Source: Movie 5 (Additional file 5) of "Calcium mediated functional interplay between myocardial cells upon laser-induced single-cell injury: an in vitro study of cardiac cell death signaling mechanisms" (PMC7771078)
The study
The authors culture heart cells from embryonic rats (18-19 days), kill single chosen cells with a pulsed UV laser (355 nm), and film how the surrounding heart muscle cells (cardiomyocytes) and non-muscle cells respond.

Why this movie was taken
It follows cardiomyocytes in one cluster before and after ablation. Green is Fluo-4, a dye that gets brighter when calcium inside the cell rises; beating cardiomyocytes normally show repeated calcium rises. The grey image appears to be transmitted light, showing cell outlines. The red circle marks the ablated region; the white arrows are the authors' marks on cells of the cluster. No genetic change or drug treatment is mentioned, and the exact culture type (mixed or cardiomyocyte-enriched) is not stated. Single panel. The clock runs from -00:43 to 07:36, with ablation at 0; it is labelled "s" but probably reads minutes:seconds. The frame interval for this movie is not stated. Many frames in the file are repeats. Scale bar 20 µm.

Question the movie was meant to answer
What, if anything, changes in the calcium signal and appearance of the other cells in the cluster after the laser hit, when, and where?

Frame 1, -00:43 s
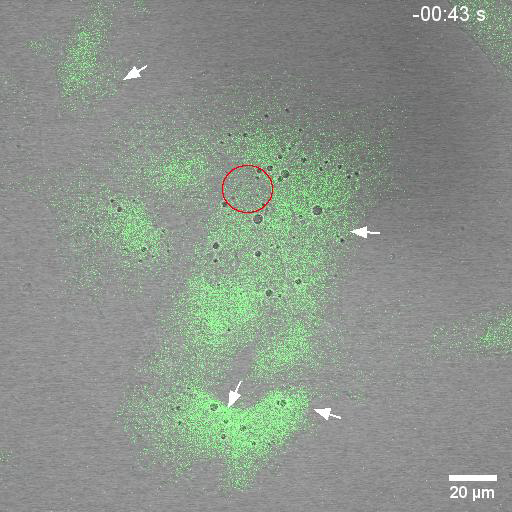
These are embryonic rat heart cells, spread thin and apparently touching one another in a cluster, with a few neighbours set apart. In cardiomyocytes generally, each action potential opens L-type calcium channels. The incoming calcium triggers a larger release from the sarcoplasmic reticulum through ryanodine receptors, the myofibrils contract, and SERCA and the sodium-calcium exchanger then clear the calcium. Gap junctions pass current between cells, so a cluster often beats as one. The same junctions could carry calcium or other damage signals from a dying cell, unless high calcium closes them; ATP leaking from it could also reach cells that are not in contact. Killing one cell tests which of these effects its neighbours feel.

Before the laser, the cells look intact, with broad, flat outlines and no blebbing or rounding. Fluo-4 signal is moderate and diffuse, strongest in the marked cells at the far end of the cluster from the target and weaker inside the target circle. That unevenness may reflect cell thickness or dye loading as much as calcium. The dark round inclusions are probably lipid droplets or vacuoles, and they predate any injury. One frame cannot show whether the cells are beating, or whether they are caught at rest or mid-transient.

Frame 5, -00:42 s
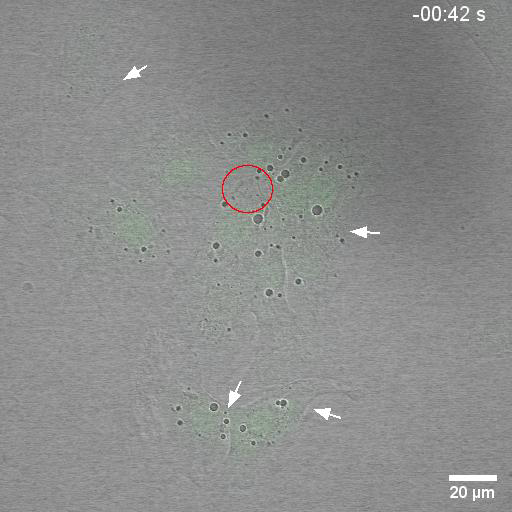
The cells cannot yet be said to have beaten, because most of the fall in Fluo-4 within this clock second is probably a change of acquisition or display. The marked cell well apart and a cell at the edge of the field dim about twelve-fold, as do parts of the cluster, and the coarse grain of the first frame vanishes. A calcium transient ending by SERCA uptake and sodium-calcium exchange would not be expected to dim every cell in view by the same factor. The level in my first note therefore says little about calcium.

What remains is more informative. The cells around the target, the far pair and compact patches in the outlying cell and beside the target dim only four- to nine-fold, so they keep relatively more signal than the rest. They may be caught in the tail of a beat, with calcium lingering in nuclei, but one frame cannot prove it.

The inclusions hold their positions, so there is no obvious shortening. With the dye dim, a boundary between the two marked cells at the far end becomes visible, a likely site for coupling. All of this precedes the laser.

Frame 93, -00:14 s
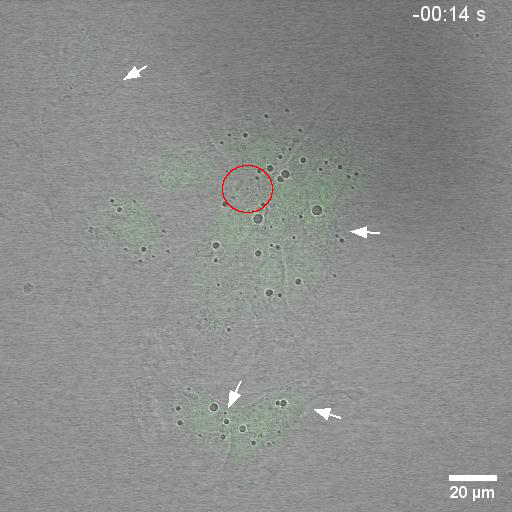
The cluster beats spontaneously and together, with no laser input. Between -00:40 and -00:14 Fluo-4 rises and falls about nine times, each rise lasting roughly one to two sampled points and then returning to the same low level, so the calcium does not drift slowly. Rises come about two to five seconds apart. They are shared by the cells around the target, the far pair, the outlying cell beside the cluster and the patch beside the target. Synchrony over more than 100 µm within one sample suggests action potentials passing through gap junctions, so the outlying cell is probably coupled too, perhaps through a process too thin to see.

At -00:28, about a second after a beat, the outlying cell and parts near the target keep compact patches of signal while the lower cluster has cleared. This is probably slower nuclear clearance rather than an early beat there. At -00:40 and -00:22 the lower cells are bright while the upper ones are still dim, as expected if a beat begins part-way through a top-to-bottom scan.

The marked cell well apart does not join in; its signal swells and fades faintly over tens of seconds. It is probably uncoupled, and possibly not a cardiomyocyte. Any response to the laser must stand out from this rhythm.

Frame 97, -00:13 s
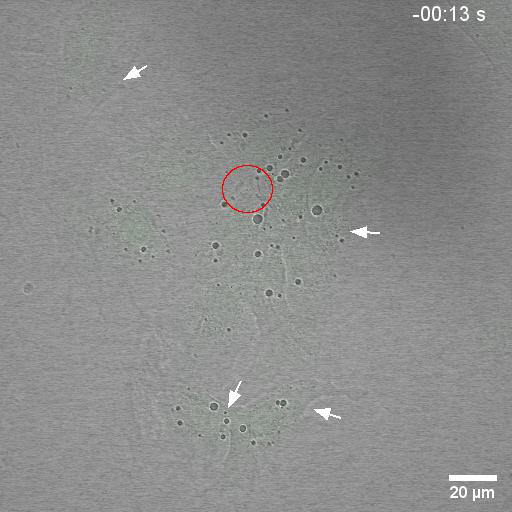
The cluster has just finished another shared beat. Within about one clock second Fluo-4 drops sharply in the cells around the target, the marked pair at the far end, the outlying cell beside the cluster and the patch beside the target. The marked cell well apart does not change, which argues against a change in illumination and supports real calcium clearance in the coupled cells. The fall matches those after the earlier beats.

The outlying cell keeps a compact, rounded patch of signal, about 10 µm across, after its surrounding cytoplasm has dimmed. This is probably its nucleus: in rat ventricular myocytes loaded with Fluo-4, the nuclear transient appears later and decays more slowly than the cytoplasmic one, because calcium must leave through nuclear pores before SERCA can remove it [PMC6373492]. Greater thickness there, or a slightly later beat, could also explain it.

The inclusions and borders barely move, and the target cell remains intact. A fast, cluster-wide dimming is therefore normal here and cannot by itself signal injury later.

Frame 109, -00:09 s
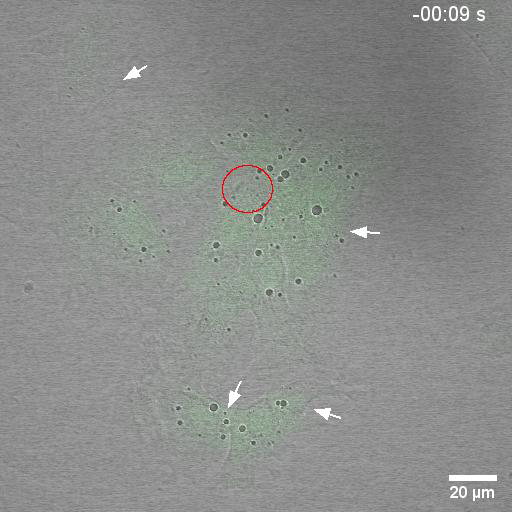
The cluster fires two separate beats in quick succession before the laser. Fluo-4 is low at -00:12, rises around -00:11, falls at -00:10, then rises again at -00:09 near the target, in the far marked pair, in the outlying cell beside the cluster and in the patch beside the target. The two beats are about two seconds apart, at the short end of the two- to five-second spacing seen so far.

At -00:11 the signal sits partly in compact patches, including beside and below the target; by -00:09 it fills much more of the cytoplasm. Probably -00:11 was caught late in a transient, with nuclei still holding calcium, and -00:09 near a peak. That would support the nuclear lag suggested earlier. The marked cell well apart stays at the same faint level through both beats, so it is probably not electrically coupled to the cluster.

Some inclusions below the target move by 0.2–0.4 µm toward it when calcium is high, and do so at each beat, so the cells probably twitch weakly against their attachment to the dish. The target is still intact.

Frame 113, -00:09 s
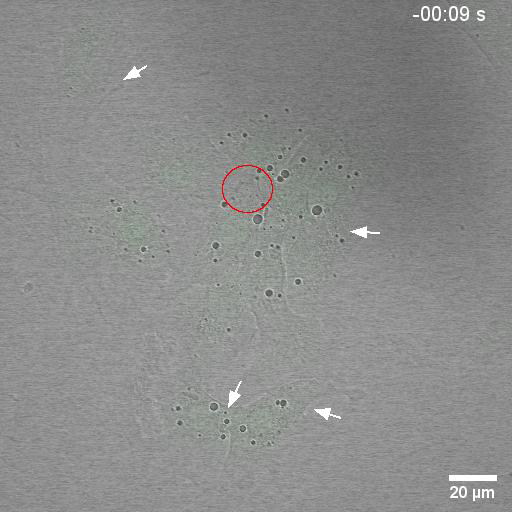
The cluster is completing another beat, with calcium cleared from the cytosol within about a second. Fluo-4 falls together around the target, in the far marked pair, in the outlying cell and in the patch beside the target. With the low at -00:10, this brackets one transient within about two seconds, a time course that suits SERCA and sodium-calcium exchange.

The outlying cell beside the cluster again keeps a compact central patch as its surrounding cytoplasm dims, as at -00:13. That repetition favours slow nuclear clearance over a chance late beat, though greater thickness there could still contribute.

As calcium falls, inclusions below the target slip back away from it by roughly 0.2–0.4 µm, while those above it and in the outlying cell barely move. The cells below the target are probably relaxing from a weak twitch, which strengthens my last suggestion; the outlying cell shares the calcium beat with little visible shortening. The target cell shows no damage, so this is still baseline beating.

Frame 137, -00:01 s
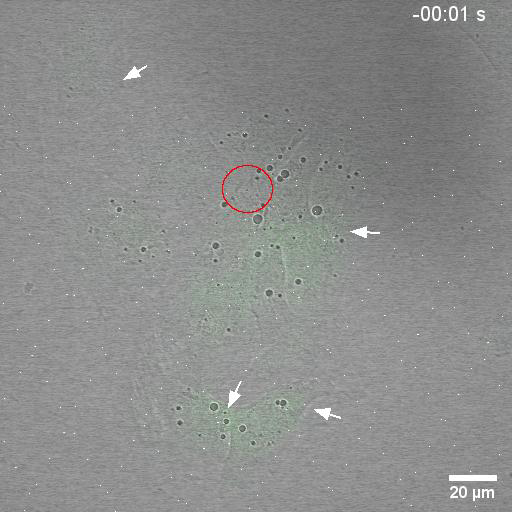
The cluster keeps beating right up to the laser. It fires strongly at about -00:07 and again at about -00:04, with calcium rising around the target, in the far marked pair, in the outlying cell and in the patch beside the target. After each beat most cytoplasm clears within a second, while the outlying cell keeps its compact patch, which again favours slow nuclear clearance. By -00:02 all these cells are back at their low level.

At -00:01 calcium is high in the lower cluster and far pair but low around the target. Because the image is probably scanned from the top, this looks like a beat starting mid-scan rather than a failure near the target; ordinary beats at -00:40 and -00:22 gave the same picture.

Fine specks appear from just above the cluster downward in this scan, so the UV pulses had probably already begun. The rise could therefore be triggered by the laser or be the next spontaneous beat, since it comes about three seconds after the last one, a normal interval here. The target cell shows no rupture or blebbing, and its neighbours keep their outlines.

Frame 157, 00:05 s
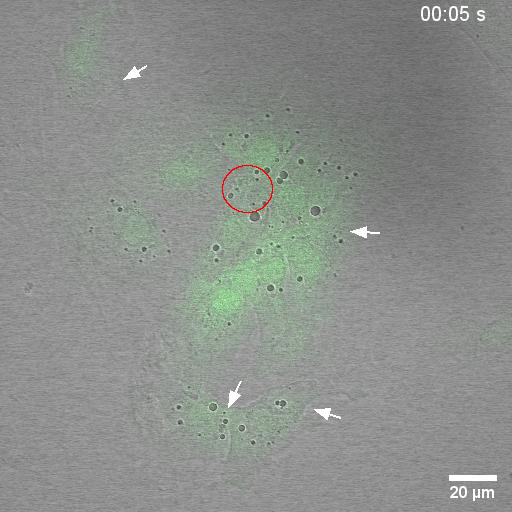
The laser hit stops the cluster from relaxing and then sends a slower calcium rise out from the wound. For the first seconds every cell that had been beating stays at about its beat-peak Fluo-4 level instead of falling, including the far pair and the outlying cell beside the cluster. The marked cell well apart is unchanged until about 00:02, so this is not a change in imaging. Such an immediate, shared hold suggests that the leaky target depolarises its partners through gap junctions.

On top of it, Fluo-4 climbs above any beat, first just below the target by 00:02, then along the lower cells by 00:03–00:05, at roughly 20–30 µm per second. That is far too slow for an action potential and suggests calcium or a messenger passing between cells, amplified by store release. The target area rises too, but stays dimmer than the cells below.

The marked cell well apart brightens steeply from about 00:03 and a cell at the field edge from about 00:05. Neither shared the beats, so a diffusing signal such as leaked ATP is plausible.

The lower cells' inclusions move 1–2 µm toward the wound, and one at the target's edge about 4 µm, more than any twitch: contracture is starting.

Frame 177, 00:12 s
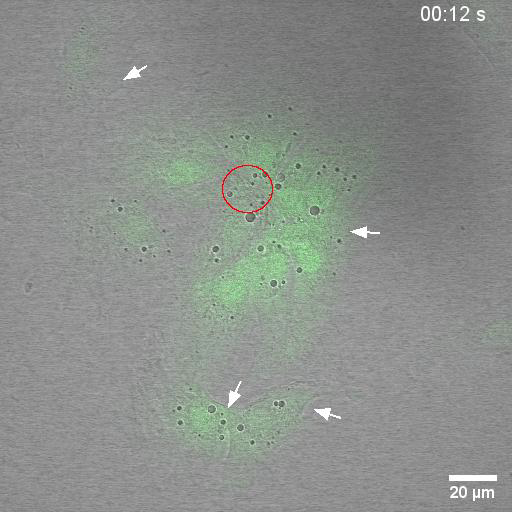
The injured cluster is holding a sustained calcium load and contracting, rather than resuming its beat. Over seven seconds Fluo-4 shows no beat-like fall near the wound. The elongated lower cell stays close to its peak, while the cell beside it, nearer the marked edge, climbs steadily to about twice its beat level. The patch beside the target, on the other side, also rises from about 00:05. Calcium entry or store release is probably outpacing SERCA and the exchanger in all of these.

Inclusions in the lower cells move another 1–3.5 µm toward the wound, strengthening the case for contracture. One large inclusion at the target's edge fades from focus, probably as the cell thickens or rounds.

The second rise now reaches the far pair: the partner nearer the lower cells brightens from about 00:06 and the other from about 00:08, so by 00:12 they differ across their border. A partly restrictive junction would give such a delay.

The outlying cell beside the cluster still holds its beat-peak level without rising further, although it lies nearer the wound. It shares the loss of relaxation but not yet the spreading rise. The marked cell well apart and the edge cell peak by 00:05–00:07 and are already fading.

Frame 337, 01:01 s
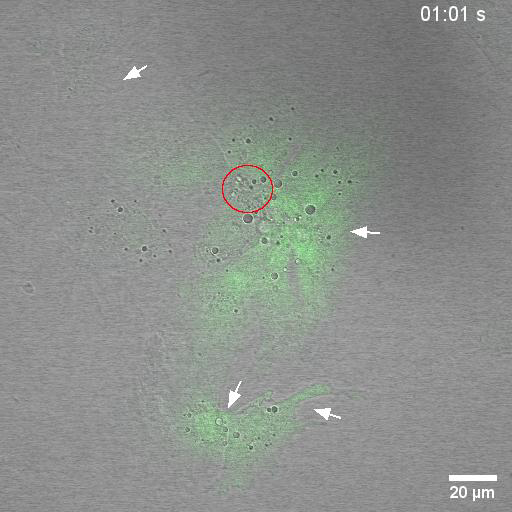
The damage response has reached the far pair, which now appears to be in sustained contracture. Fluo-4 peaks in both partners at 00:20–00:28, well above any beat, then eases only partly. Inclusions in both move about 2–5 µm toward their shared border and away from the wound, mostly by 00:28. Their outer edges pull in, leaving thin arms, probably still attached to the dish.

Near the wound, a cleft opens between the lower cells by 00:20 as their inclusions draw 6–9 µm from their starting places. The target's interior becomes granular, consistent with death. From about 00:40 the lower cell away from the marked edge swings between high and partly lowered Fluo-4 every few seconds, so it can still pump calcium, and overfilled stores are probably releasing it in bursts.

The outlying cell rises to about 1.7 times its beat level by 00:30, returns almost to rest by 00:55, and its inclusions move less than 1 µm. Having shared the beats, it is probably coupled, yet it recovers. In paired cardiomyocytes, sodium moving through gap junctions, with the calcium rise it causes, is thought to spread hypercontracture [PMC12325465]; that could operate here, but coupling alone does not decide which cells contract.

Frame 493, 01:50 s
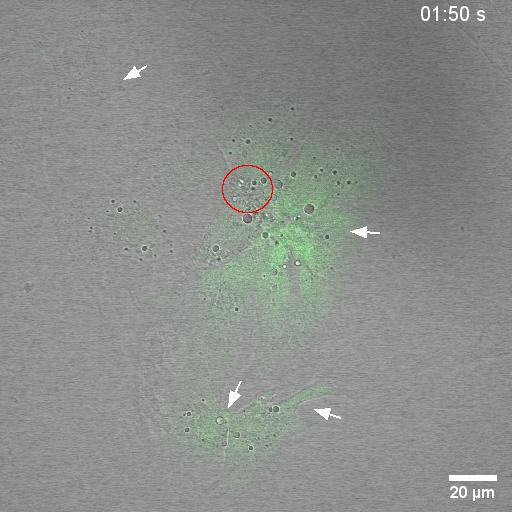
The injured cells no longer share one calcium rhythm. The lower cell on the side of the cleft away from the marked edge oscillates repeatedly, settling to one rise about every three seconds between 01:15 and 01:43, then drops to small fluctuations. Each rise tends to appear at the cell's wound end and reach its far tip about one sample later, so these are probably calcium waves released from overfilled sarcoplasmic reticulum. Its neighbour across the cleft stays high with only small ripples, and the far partner nearest the lower cells gives its own brief rises at other times. Loss of synchrony fits cleft separation or calcium-driven gap-junction closure.

Contracture is still advancing near the wound: inclusions around the cleft move up to about 2.5 µm closer, reaching 6–9 µm in all. In the far pair it has stopped, and one partner's inclusion has slipped back by roughly half a micrometre. The thin arm persists.

The patch beside the target, on the side away from the marked edge, brightens briefly near 01:07 together with the outlying cell, then returns close to rest. The far pair dims gradually. Bleaching or dye loss could contribute to slow dimming, but not to the repeated recoveries.

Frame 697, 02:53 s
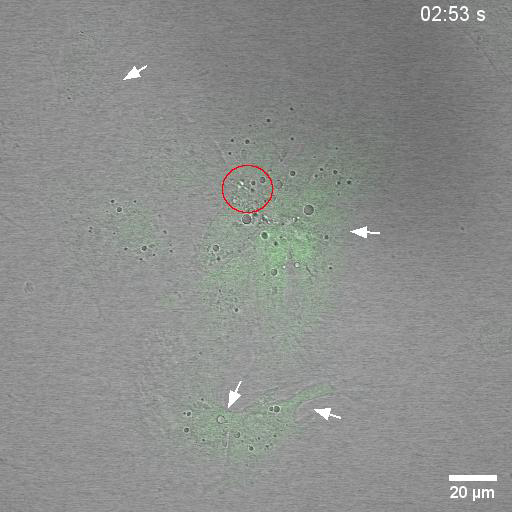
The contracted cluster is slowly losing its raised Fluo-4 signal while staying shortened. Near the wound, the signal fades over tens of seconds, first in the broad outer cytoplasm of the lower cells and in the cell beside the target, and lasts longest in the thick, drawn-in region around the head of the cleft. SERCA and the sodium-calcium exchanger may be gaining ground as entry slows, but dye leaking from damaged membranes, or bleaching, would also dim these cells.

The lower cell away from the marked edge loses its waves soon after 02:00. The far partner nearest it still gives brief, isolated rises until about 02:50, unmatched in its neighbour or near the wound, so some stores can still load and release calcium even though the shared rhythm is gone. Inclusions stay within about 0.6 µm and the cleft remains, so contracture persists. The target stays granular.

The outlying cell and the patch beside the target brighten from about 02:35 by roughly half above their recent low level, without contracting. A slow rise in resting calcium would do this, as might a small focus change. Either way, the dimming is not uniform across the field.

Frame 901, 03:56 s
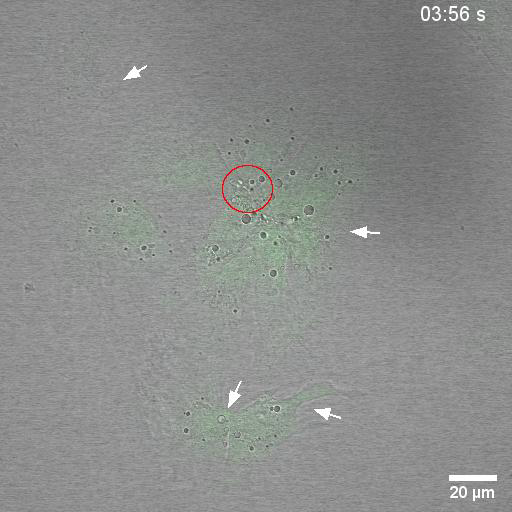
The most heavily loaded cells near the wound are losing their raised Fluo-4 signal and staying largely contracted. The bright region around the head of the cleft, which had outlasted the rest, fades gradually and by 03:56 holds little more than half its level at 02:53. A decline over tens of seconds is far slower than a beat's recovery. It could mean that SERCA and the exchanger are slowly clearing calcium, or that dye is leaking.

The outlying cell and the patch beside the target do the opposite: both climb until about 03:20, ending near twice their low of 02:00–02:30 and just below their former beat peaks. The rise is smooth, without beats. Uniform bleaching cannot produce opposite trends; a slow rise in resting calcium could, and a focus change may contribute, as the inclusions also alter in contrast. A cell at the field edge that never shared the beats gives a slow rise of about 25 seconds near 03:40.

Most inclusions keep their contracted positions, but several near the cleft have drifted back outward by 0.5–1 µm, perhaps the first slow yielding of the contracture. The cleft becomes harder to see, which is not evidence that contacts have re-formed. The target stays granular, and no shared beat appears.

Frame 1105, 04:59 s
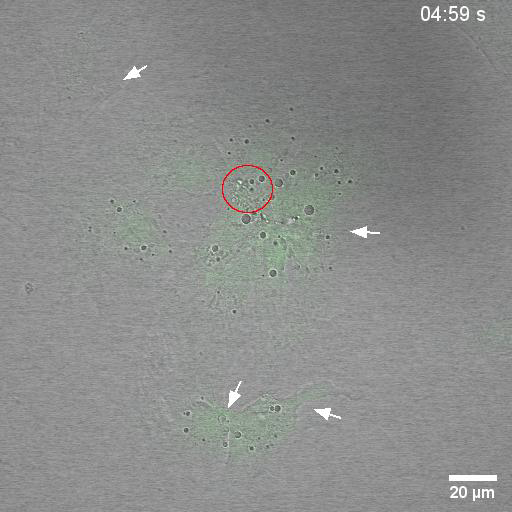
The injured cluster has settled into a near-steady state: its cells stay largely contracted, and the Fluo-4 decline near the wound has levelled off. The outlying cell and the patch beside the target also hold the raised level they reached about 03:20. The region around the head of the cleft keeps a compact brighter patch, perhaps a nucleus or simply thicker cytoplasm, that varies between sampled times without a clear trend. If imaging continued at the same rate, steady bleaching or dye loss should have kept dimming these cells, so the plateau modestly favours calcium removal coming into balance with residual entry. Fluo-4 without calibration cannot say whether that level is normal resting calcium, though it remains above the pre-laser low.

Most inclusions in the lower cells and far pair stay within about 0.4 µm, but one beside the cleft drifts back another micrometre or so. Contracture thus holds with, at most, slow local yielding. Inclusions in the far pair change contrast in place, which fits a small focus shift or the cells thinning slightly. The target remains granular. No shared beat appears, and beats before the laser were readily caught at this sampling.

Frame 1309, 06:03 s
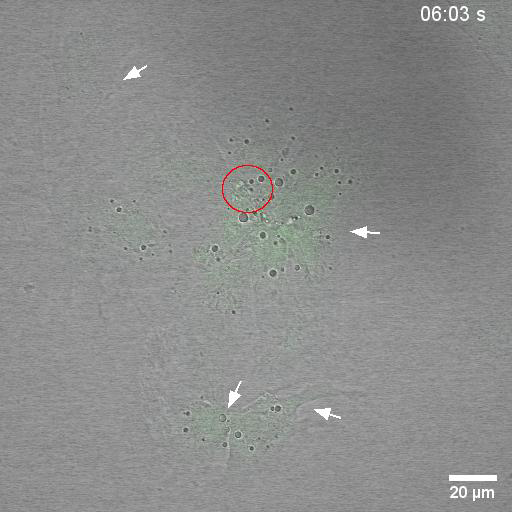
The cells remain contracted and quiet, while Fluo-4 drops together across the responding cells and their coupled neighbours. After a plateau, the signal falls within about half a minute from roughly 05:30: by a third or more in the cells near the wound and the far pair, and by about half in the outlying cell that never contracted and in the patch beside the target. Steady bleaching would not wait and then act this quickly. A focus change fits well, since inclusions alter in contrast at about the same time; a shared fall in resting calcium is also possible. This weakens the balance of clearance and entry I inferred at 04:59.

Around the cleft, the lower cells keep the clearest signal, but the compact patch loses its edge by 06:03, so it cannot be read as a calcium event. The far pair's arm dims, though its outline persists. Most inclusions hold position within about 0.3 µm; the large one below the target shifts by about 1 µm at most. Those in the lower cell sharpen while the target's granules soften, again fitting a small focus change. Contracture persists, and no shared beat returns.

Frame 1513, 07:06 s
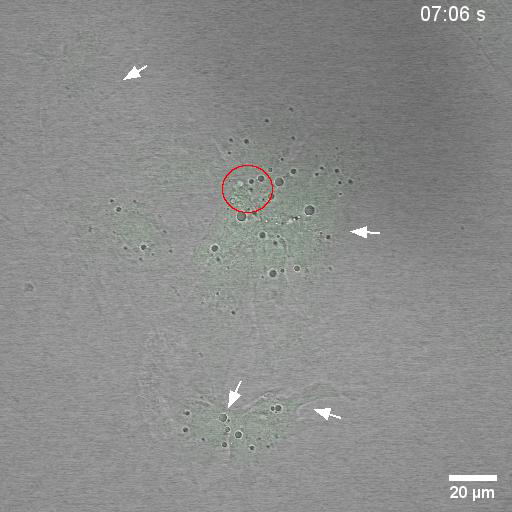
The lower cells around the cleft slowly lose more of their raised Fluo-4 signal, but they neither resume beating nor release most of their shortening. Their bright patch dims with small fluctuations between 06:03 and 07:06, yet stays at roughly twice its pre-laser resting level and above the rest of the lower cells. The far pair falls only slightly, and the outlying cell hardly changes, so uniform bleaching cannot fully explain the local loss. Slow calcium removal, or dye leaking from the most damaged cells, is probably contributing; thicker cytoplasm there could explain part of the excess.

The marked cell well apart gives a faint, slow rise near 06:35, so it can still signal on its own.

Inclusions in both groups stay within about 0.5 µm and the arm's outline remains. They lie short of their most contracted positions by about 1 µm in most places, 2 µm in one far partner and up to 3 µm beside the cleft. That slow, partial return as the indicator falls makes complete rigor less certain; residual calcium or myofibril damage could hold the rest. The target's granules and a curved contour in the lower cell look clearer, but a slight focus change could do this.

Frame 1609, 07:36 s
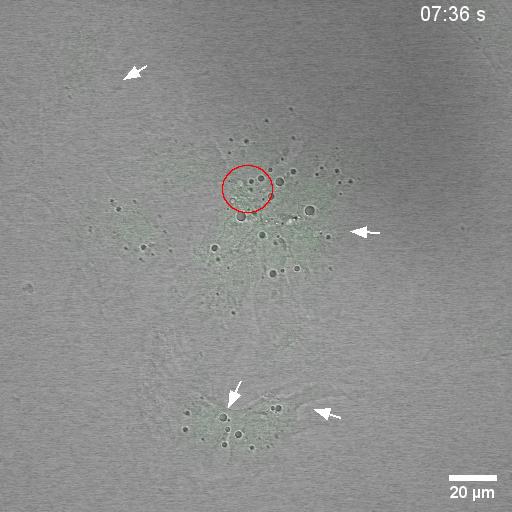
The injured cluster ends the movie quiet and still mostly contracted. Over these last 30 seconds inclusions near the wound and in the far pair move less than about 0.3 µm, the target remains granular, and no shared calcium rise appears, although beats before the laser were readily caught at this sampling. The lower cells' patch around the cleft stays visible at about twice its pre-laser resting level, varying from frame to frame without a trend.

A cell at the field edge, which never shared the cluster's beats, gives another slow rise near 07:20 and settles again. The dye and optics can therefore still report calcium, which makes the cluster's silence more convincing.

The outlying cell is slightly fainter by 07:36, and the far pair's arm is harder to trace. Bleaching, dye loss or small focus changes could explain both. Over the preceding minutes the cells gave back part of their shortening, but most remains: about 5–8 µm in the lower cells and 2–4 µm in the far pair. Residual calcium, myofibril damage or rigor could hold it. The movie cannot show whether these neighbours are dying or could relax fully later, since it has no viability marker or calcium calibration.

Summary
Before the laser the cells beat together. About 14 brief Fluo-4 rises occur in 43 s, two to five seconds apart, shared by the cluster, the far pair, the outlying cell beside it and a patch beside the target, with twitches of only 0.2–0.4 µm. The likely cycle is L-type calcium entry, ryanodine-receptor release, then clearance by SERCA and sodium-calcium exchange, synchronised by gap junctions. The marked cell well apart never joins. After ablation all the beating cells first hold their beat-peak level. A larger rise then spreads from just below the target through the lower cells (00:02–00:05), to the patch (from 00:05) and the far pair (from 00:06–00:08, peak 00:20–00:28). Inclusions shift 6–9 µm in the lower cells and 2–5 µm in the far pair, which is contracture, probably driven by calcium overload. A cleft opens by 00:20. One lower cell oscillates from about 00:40 to 01:43, every three seconds at its steadiest. Fluo-4 then declines to a plateau by about 04:00 and drops again around 05:30–06:00. Shortening eases only partly (in most places by about 1 µm, by up to 2 µm in the far pair and 3–4 µm at one point by the cleft), and no shared beat returns.

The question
The movie answers most of it. The shared rhythm stops at the hit; calcium stays high and the cells shorten, first beside the target and later in the far pair. Frames -00:09, 00:05 and 00:12 show the onset; 00:20–01:01 show contracture reaching the far pair; 03:56 and 07:36 show shortening outlasting most of the signal. The marked distant cell and an edge cell, which did not share the beats, brighten once from 00:03–00:05 and fade over about 40 s without clear contracture. Another film of this study, of three connected cardiomyocytes, shows the same step, delayed second rise and later oscillation (about every 2.5 s). The route is not shown: this is one cluster without a gap-junction or ATP block. Late dimming may include focus change or dye loss, and whether neighbours die is unknown.

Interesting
1. The outlying cell shares the beats and the immediate calcium hold, rises to about 1.7 times its beat level by 00:30, yet recovers by 00:55 and does not contract. Neither distance nor electrical coupling alone predicts contracture (moderate confidence). It may have weaker junctions for small molecules, or few myofibrils. Dye transfer, connexin-43 and troponin staining, and carbenoxolone versus apyrase would help separate these.

2. The response has two speeds: an immediate hold in every beating cell, then a rise travelling about 20–30 µm per second (timing well supported, mechanism inferred). Shared depolarisation followed by a diffusing messenger would explain it. A voltage dye with fast calcium imaging, with and without gap-junction block, would test this.

3. Shortening outlasts most of the Fluo-4 rise but slowly gives back part. Residual calcium, myofibril damage or partial rigor are all possible. A ratiometric calcium dye, an ATP sensor, blebbistatin and a viability dye could distinguish them.

4. One lower cell oscillates while its neighbour across the cleft stays high, and the far partner fires alone. These are probably waves from overloaded sarcoplasmic reticulum in uncoupled cells (moderate confidence). Ryanodine-receptor block would tell.

